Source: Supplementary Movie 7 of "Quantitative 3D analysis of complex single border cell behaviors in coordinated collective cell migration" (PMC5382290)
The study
The authors film border cell clusters in live, isolated Drosophila egg chambers. Each cluster is a pair of polar cells surrounded by border cells, and it travels between nurse cells towards the oocyte. Their software segments and tracks every nucleus and cell in 3D over time.

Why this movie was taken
It is one of several example reconstructions used with a measure of how the cells' relative positions change. Wild-type clusters expressed histone-RFP (nuclei) and PH-GFP (membranes) under upd-Gal4 and slbo-Gal4. This is a computer rendering, not raw fluorescence. Coloured bodies, apparently nuclei, are border cells, one colour per tracked identity; grey ones are the two polar cells. The yellow line is the polar axis, through both polar cell centres; the light grey sheet is the plane perpendicular to it. Two small insets show the imaging volume from other views; their green and black markers are not explained. The label counts time points; sampling was every 1 to 1.5 min, exact interval not given. No scale bar.

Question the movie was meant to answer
How do the border cells move relative to one another and to the polar cells over time?

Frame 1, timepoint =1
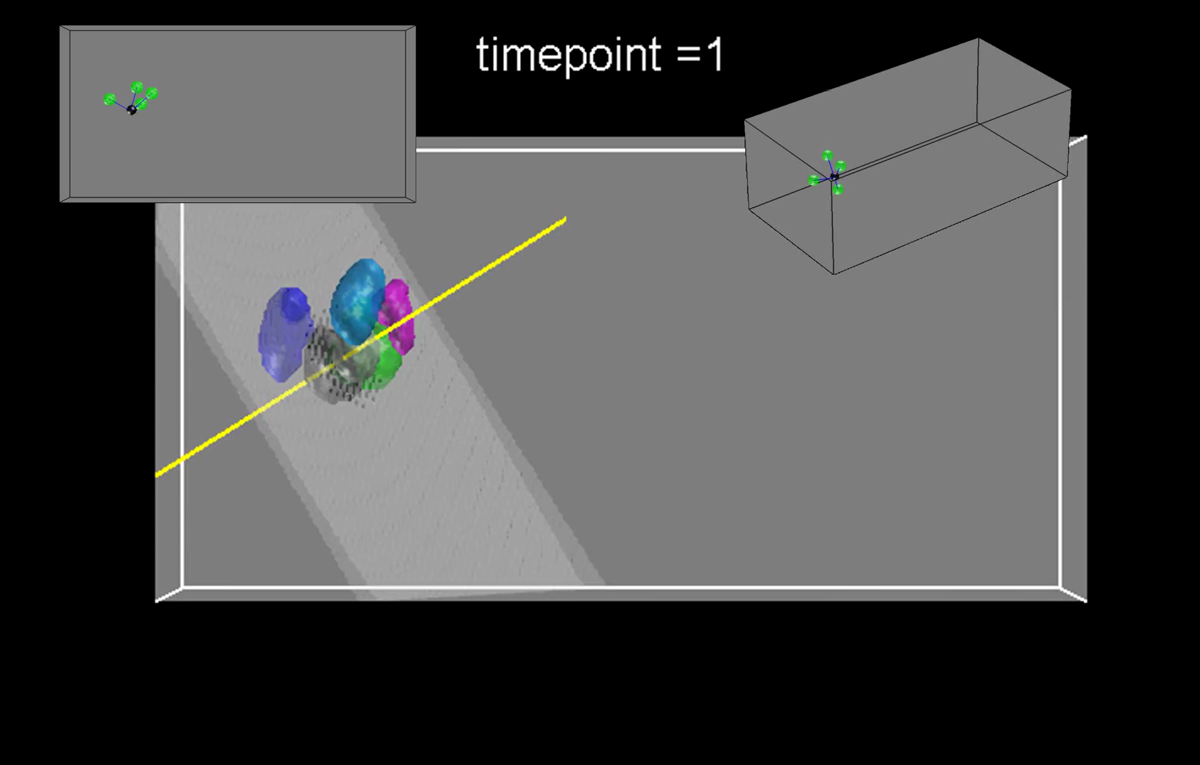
A border cell cluster is a small group that migrates as one. Two non-motile polar cells secrete the cytokine Upd, which activates JAK/STAT in neighbouring follicle cells, making them motile border cells that surround and carry the polar pair. In other work, the oocyte's ligands for the receptor tyrosine kinases PVR and EGFR bias Rac-driven protrusion toward the front, while E-cadherin holds border cells to the polar cells and gives all of them grip on the nurse cells. Border cells can also exchange leading and trailing positions. Using the polar pair as an internal reference, this experiment asks how much they rearrange and whether that differs from the cluster turning as a whole.

At the start, the cluster is compact and sits near one end of the volume, probably with its route to the oocyte ahead across the open space. Four border cell nuclei can be distinguished around the two touching polar nuclei. Their arrangement is uneven: three crowd toward one end of the polar axis, and one lies apart toward the other. That gap need not mean detachment, because the cytoplasm and membranes that would bridge it are not drawn. A single time point cannot show who leads or whether anyone is moving.

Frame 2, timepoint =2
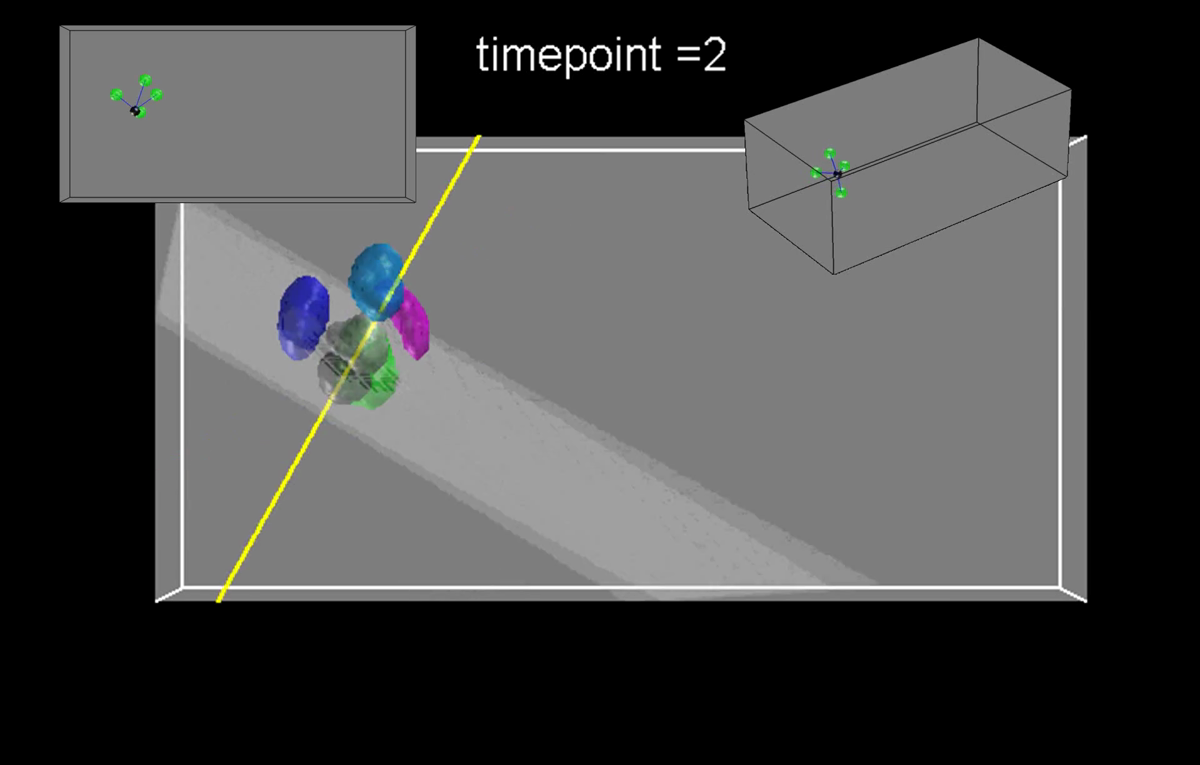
The polar pair reorients inside its ring of border cells faster than the cluster as a whole turns. In this view the polar axis swings by roughly 30° in one interval, yet the four border cell nuclei keep the same order and do not swing round with it. The border cell that sat apart now lies beside the polar pair, near the perpendicular plane, and one from the crowded group now caps the axis. So border cells can change position relative to the polar axis without trading places.

The polar cells are probably being pushed and pulled passively, as border cells tug unequally through E-cadherin contacts. However, the two polar nuclei lie so close together that small nuclear shifts or segmentation errors would also tilt the axis, so one step is weak evidence.

Most nuclei shift slightly toward the open space, and the one capping the axis moves farther from the polar pair, so the group loosens a little. One step this small cannot establish directed migration.

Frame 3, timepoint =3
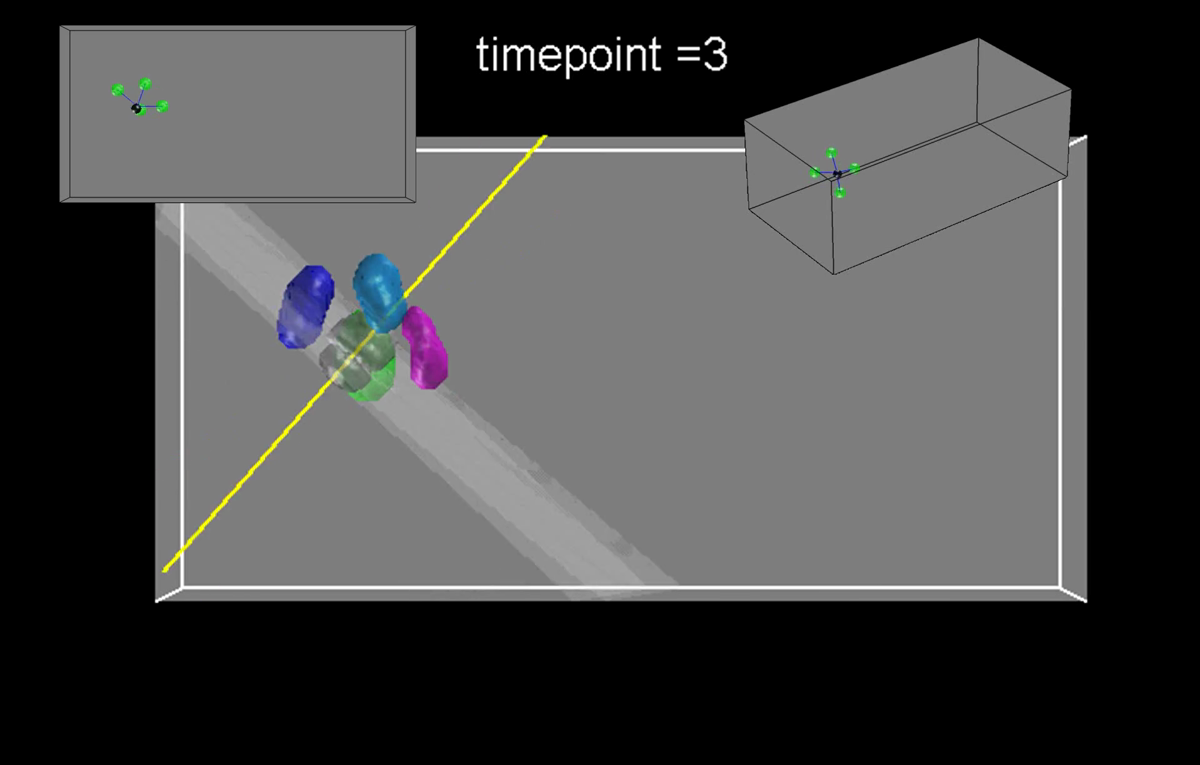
One border cell slides round the polar pair faster than its neighbours. The border cell nearest the open space swings roughly 30° around the polar nuclei in this view, coming out from beside the axis-capping cell, while that cell and the one on the far flank barely change their angle. The polar axis turns about 12° in the same direction and also levels in depth, since its perpendicular plane is now seen more nearly edge-on. With everything turning one way by unequal amounts, this looks like slight shared turning plus individual sliding; order is still kept.

The capping cell moves back toward the polar pair, reversing the earlier loosening, so that spread was a fluctuation. The polar nuclei scarcely advance, so the cluster is reshaping more than travelling. The sliding cell is probably gripping nurse cell surfaces on the open side while remodelling its E-cadherin contacts, but nuclei can shift within a cell, and no protrusions are drawn to show it leading.

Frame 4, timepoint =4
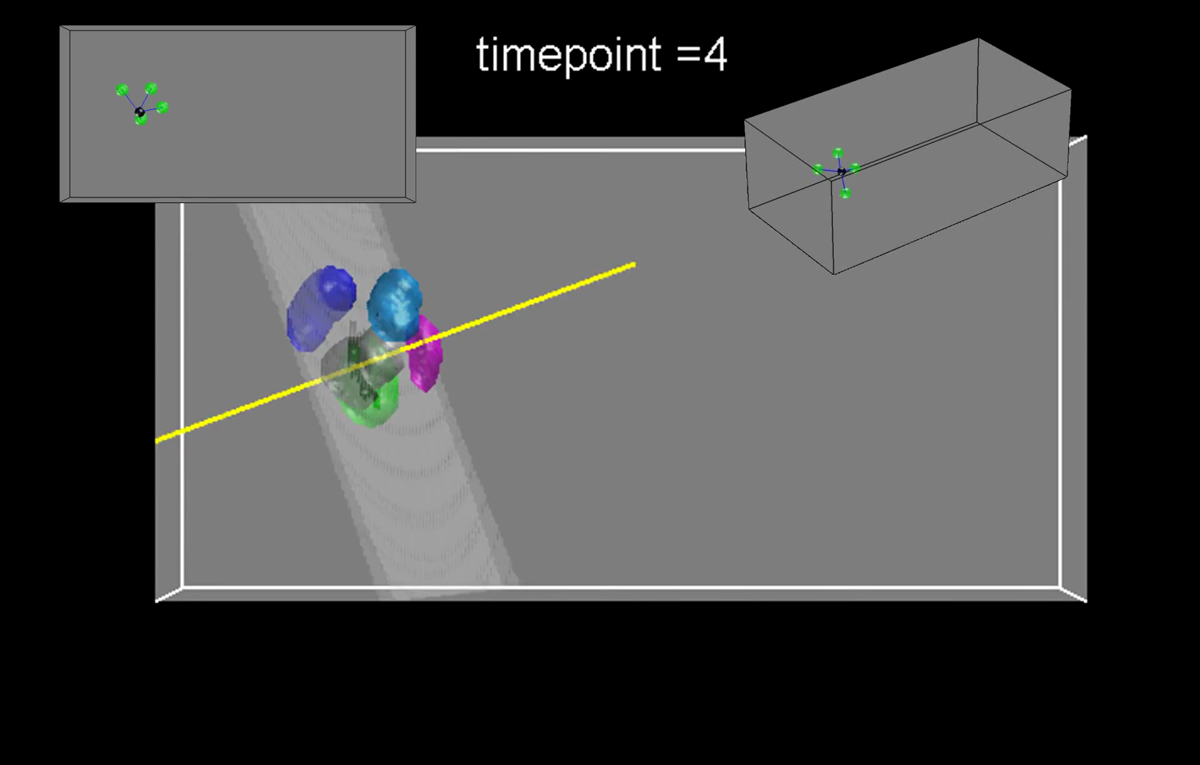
The polar pair turns again within its border cells, much more than the ring does. The polar axis swings nearly 30° in this view, in the same direction as last time, and tilts in depth, undoing the earlier levelling. Two border cells follow by only about 10°, while the open-side cell shifts back slightly the other way, toward its neighbour. This weakens my earlier reading of shared turning plus steady sliding by that cell.

The open-side border cell now caps the axis instead of its neighbour, mostly because the polar pair turned beneath it; order in the ring is kept. A change in position relative to the polar axis therefore need not mean that a border cell crawled.

Unequal pulling by border cells through E-cadherin contacts could supply the torque. Repeated turning makes random tracking error less likely, but the polar nuclei also change outline, so segmentation may contribute. The cluster barely advances.

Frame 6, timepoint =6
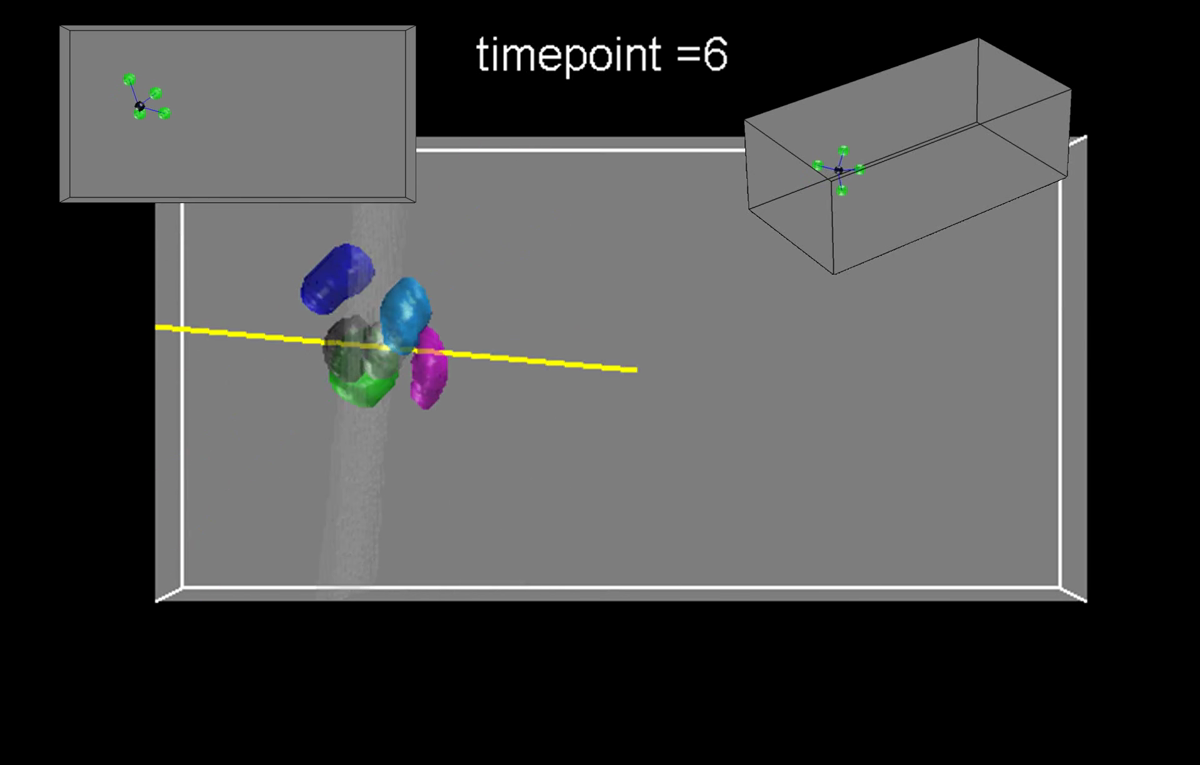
The cluster now turns largely as one body. The polar axis rotates about 25° in this view, continuing in the same direction, and three border cell nuclei follow by roughly 17–26°. Their order is kept, and the same open-side cell still caps the axis, so positions relative to the polar pair hardly change. That revives the shared turning I downgraded at timepoint 4. The polar pair turns more in the first step and the border cells more in the second, so the ring catches up.

Such a lag would fit adhesive, deformable contacts between border cells and polar cells, though these angles are near the limits of nuclear tracking. Turning the whole group probably needs unequal border cell traction on the nurse cells; neither protrusions nor forces are drawn to test this.

The axis also levels in depth late on, so the motion is three-dimensional. The cluster makes little headway toward the open space: it is rotating more than migrating.

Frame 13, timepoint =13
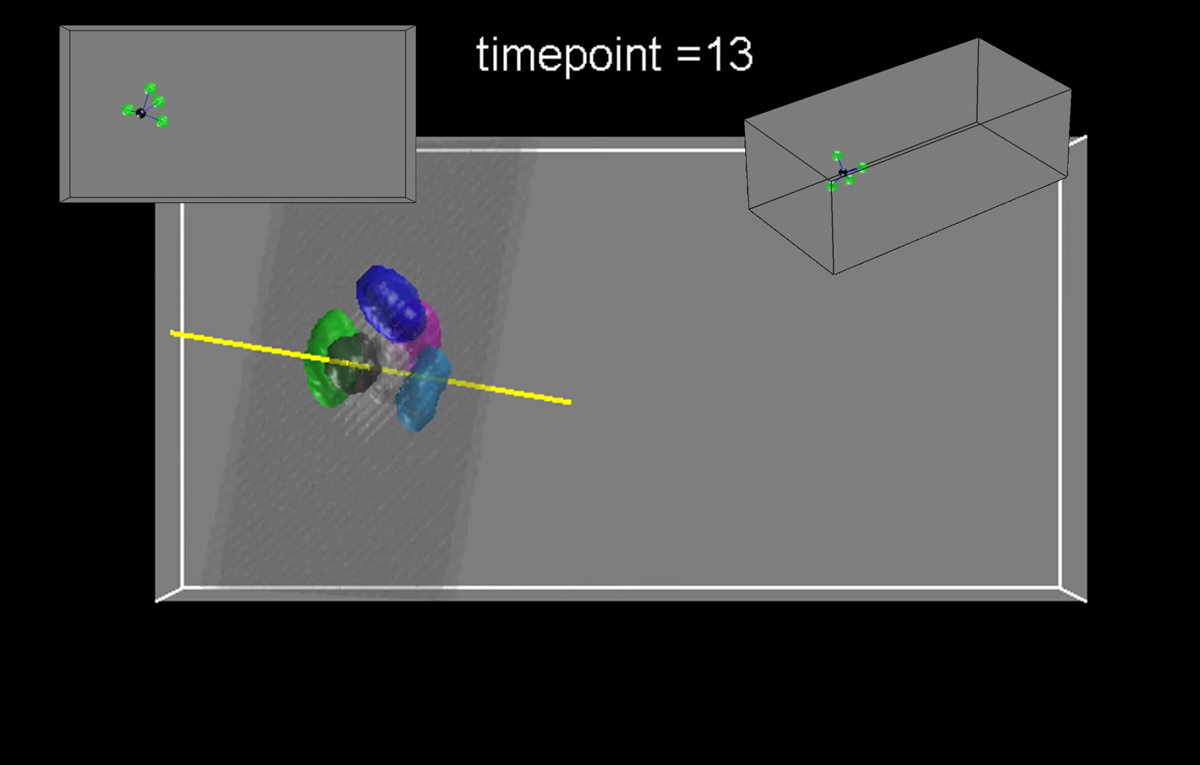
The cluster now rolls in depth, and one border cell slides within that roll. In this view two border cells swap order: the cell that capped the open-side end of the axis moves back toward the far flank, while its neighbour, nearer the viewer, takes over the cap. They cross around timepoints 8–11. The inset markers, which by position are the four border cells and the polar midpoint, put these two about one nuclear length apart in depth as they cross, and they stay about 50–70° apart around the polar pair. One therefore passes behind the other, still its neighbour, so the swap is largely how an oblique turn looks from one side.

The cell behind the polar pair moves round to the opposite end of the axis, and the far-flank cell follows in the same sense by roughly 40°. Taking both insets together, each border cell moves about 45–60° round the polar pair, and one shared rotation of about 60°, mostly out of the plane of the view, leaves 10–35° unexplained. Much of that remainder is the sliding cell closing on the far-flank cell, from about 125° apart to 70°. The polar axis wavers with little net swing in the view, tilting in depth late on. The body-like turning at timepoint 6 thus continues in another plane, with real rearrangement on top.

Such sliding probably requires E-cadherin contacts to remodel while border cells pull unequally on nurse cells, though neither is drawn. The cluster stays compact and scarcely advances over these 7–10 minutes, so it reorganises without appreciable forward migration.

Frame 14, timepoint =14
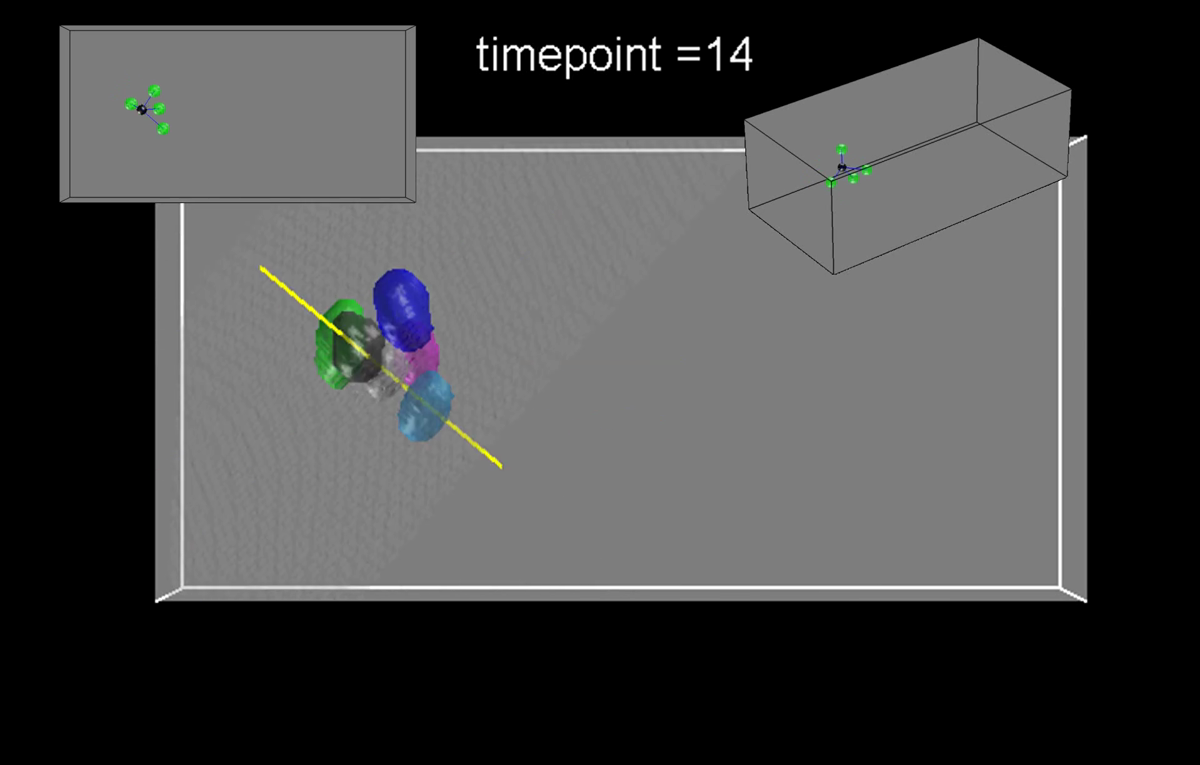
The whole cluster turns again over this single step, with the polar pair turning as far as any border cell. The polar axis swings about 30° in this view, and all four border cell nuclei move round the polar pair in the same sense: about 20–30° for the two on the open side and only 10–15° for the two on the far flank and opposite end. Their order is kept and the same cells still cap the two ends, so the order reached by timepoint 13 holds and most of this motion is shared turning, not new sliding.

The axis also looks shorter and its perpendicular plane more face-on, so the polar pair is probably tilting further in depth. How far the border cells follow that tilt is hard to judge here.

Unequal border cell traction on nurse cells, passed to the polar pair through adhesive contacts, could produce this turn, though no forces are shown. The cluster scarcely advances, so over these 1–1.5 minutes it rotates in place.

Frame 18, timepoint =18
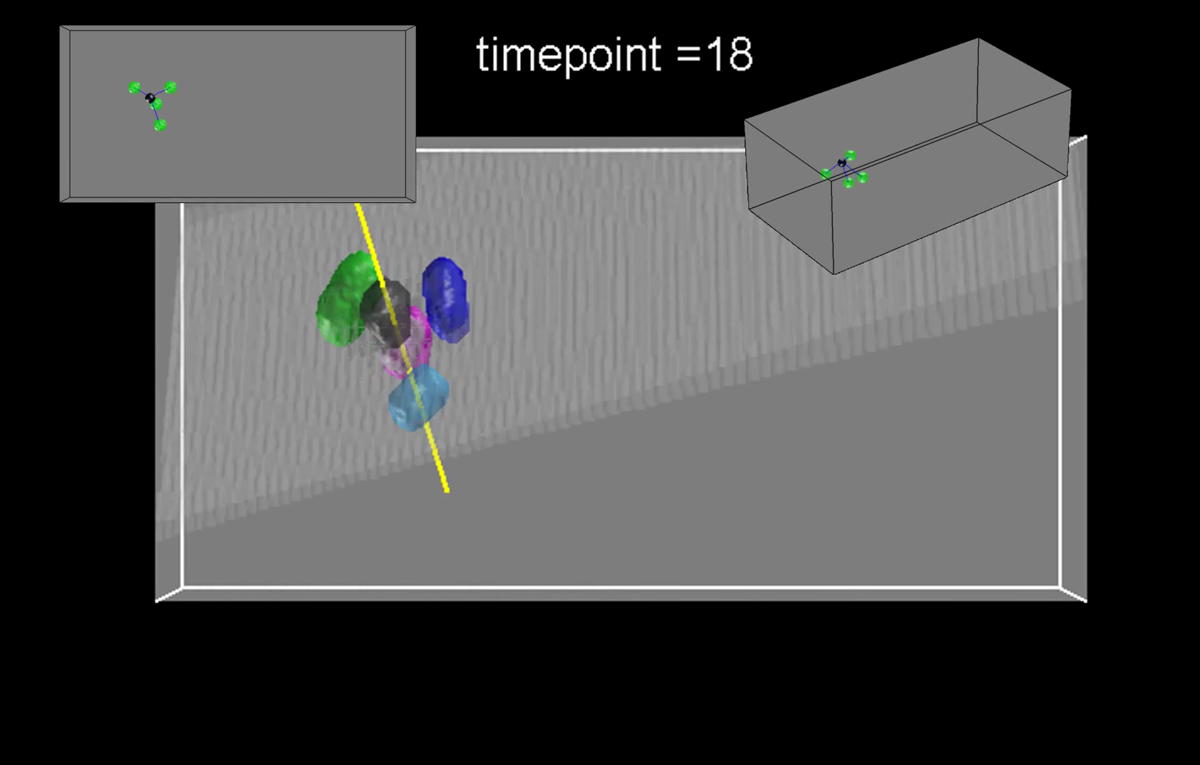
The polar pair and most of its ring turn together again, but one border cell is left behind. After almost no swing in the first step, the polar axis turns roughly 10–14° per step, about 33° in all. The open-side capping cell and the flanking cell follow by about 25–30°, so the former still caps the axis. The cell capping the opposite end follows by under 10° and now lies to one side of it. The fourth nucleus slips behind the polar pair, making its angle unreliable; no clear exchange of order occurs.

The lagging cell may grip the nurse cells more firmly, or transmit torque weakly through its polar-cell contact; neither is shown. The axis also levels and then tilts in depth, but one polar nucleus briefly looks two-lobed, so segmentation may contribute.

The polar pair shifts by roughly half a nuclear length, mostly sideways, with little advance toward the open space. Turning persists over several minutes without appreciable forward migration.

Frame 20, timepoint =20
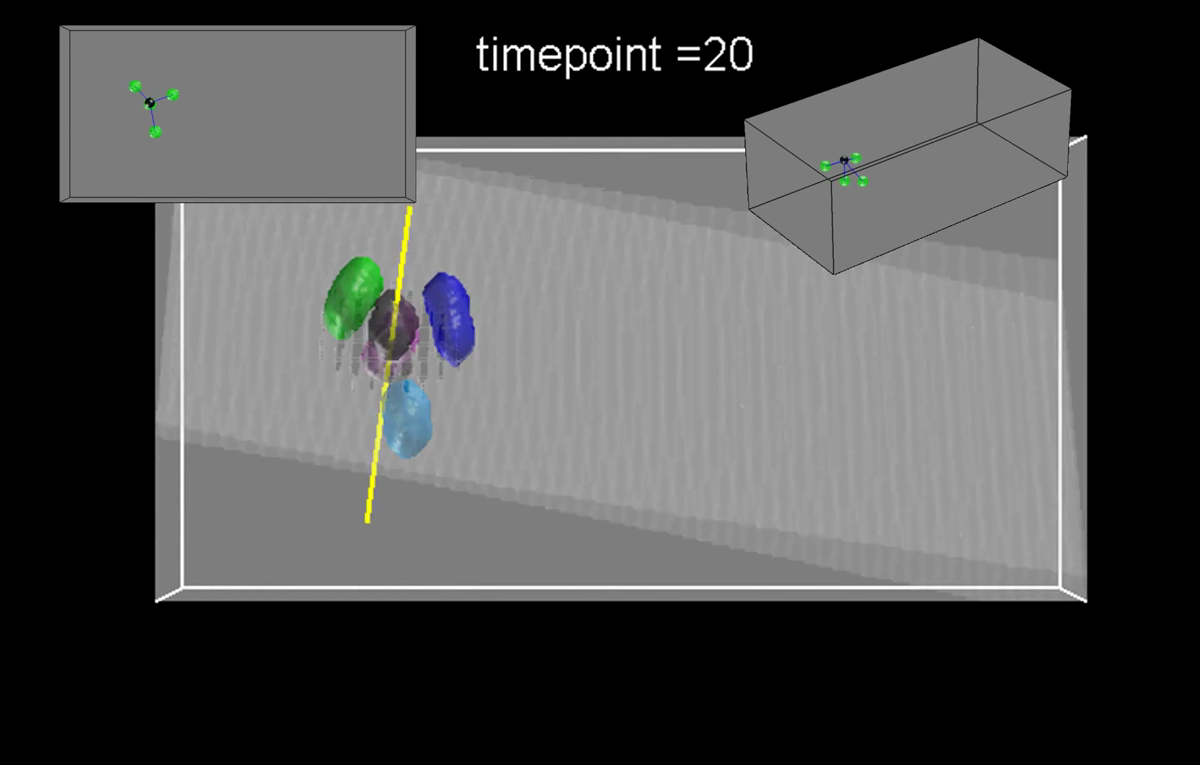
The polar pair keeps turning inside its ring, and other border cells are now left behind. The polar axis swings about 25° further in the same sense, roughly 6° and then 19°. The cell that lagged before now follows by about 15°, most of it in the second step, so its lag was temporary, weakening my suggestion of a lasting firmer grip or weaker coupling. The capping cell and the flanking cell on the open side instead turn only about 10° each. The capping cell scarcely follows the axis in the second step; it now sits some 20° off it.

It therefore loses its polar position mainly because the axis turned past it, with no visible exchange of order. The fourth nucleus is still largely hidden behind the polar pair.

Such alternating lag could arise if border cells take turns gripping nurse cells while E-cadherin contacts yield, but neither is drawn. The cluster shifts slightly toward the open space, then back, making no net advance.

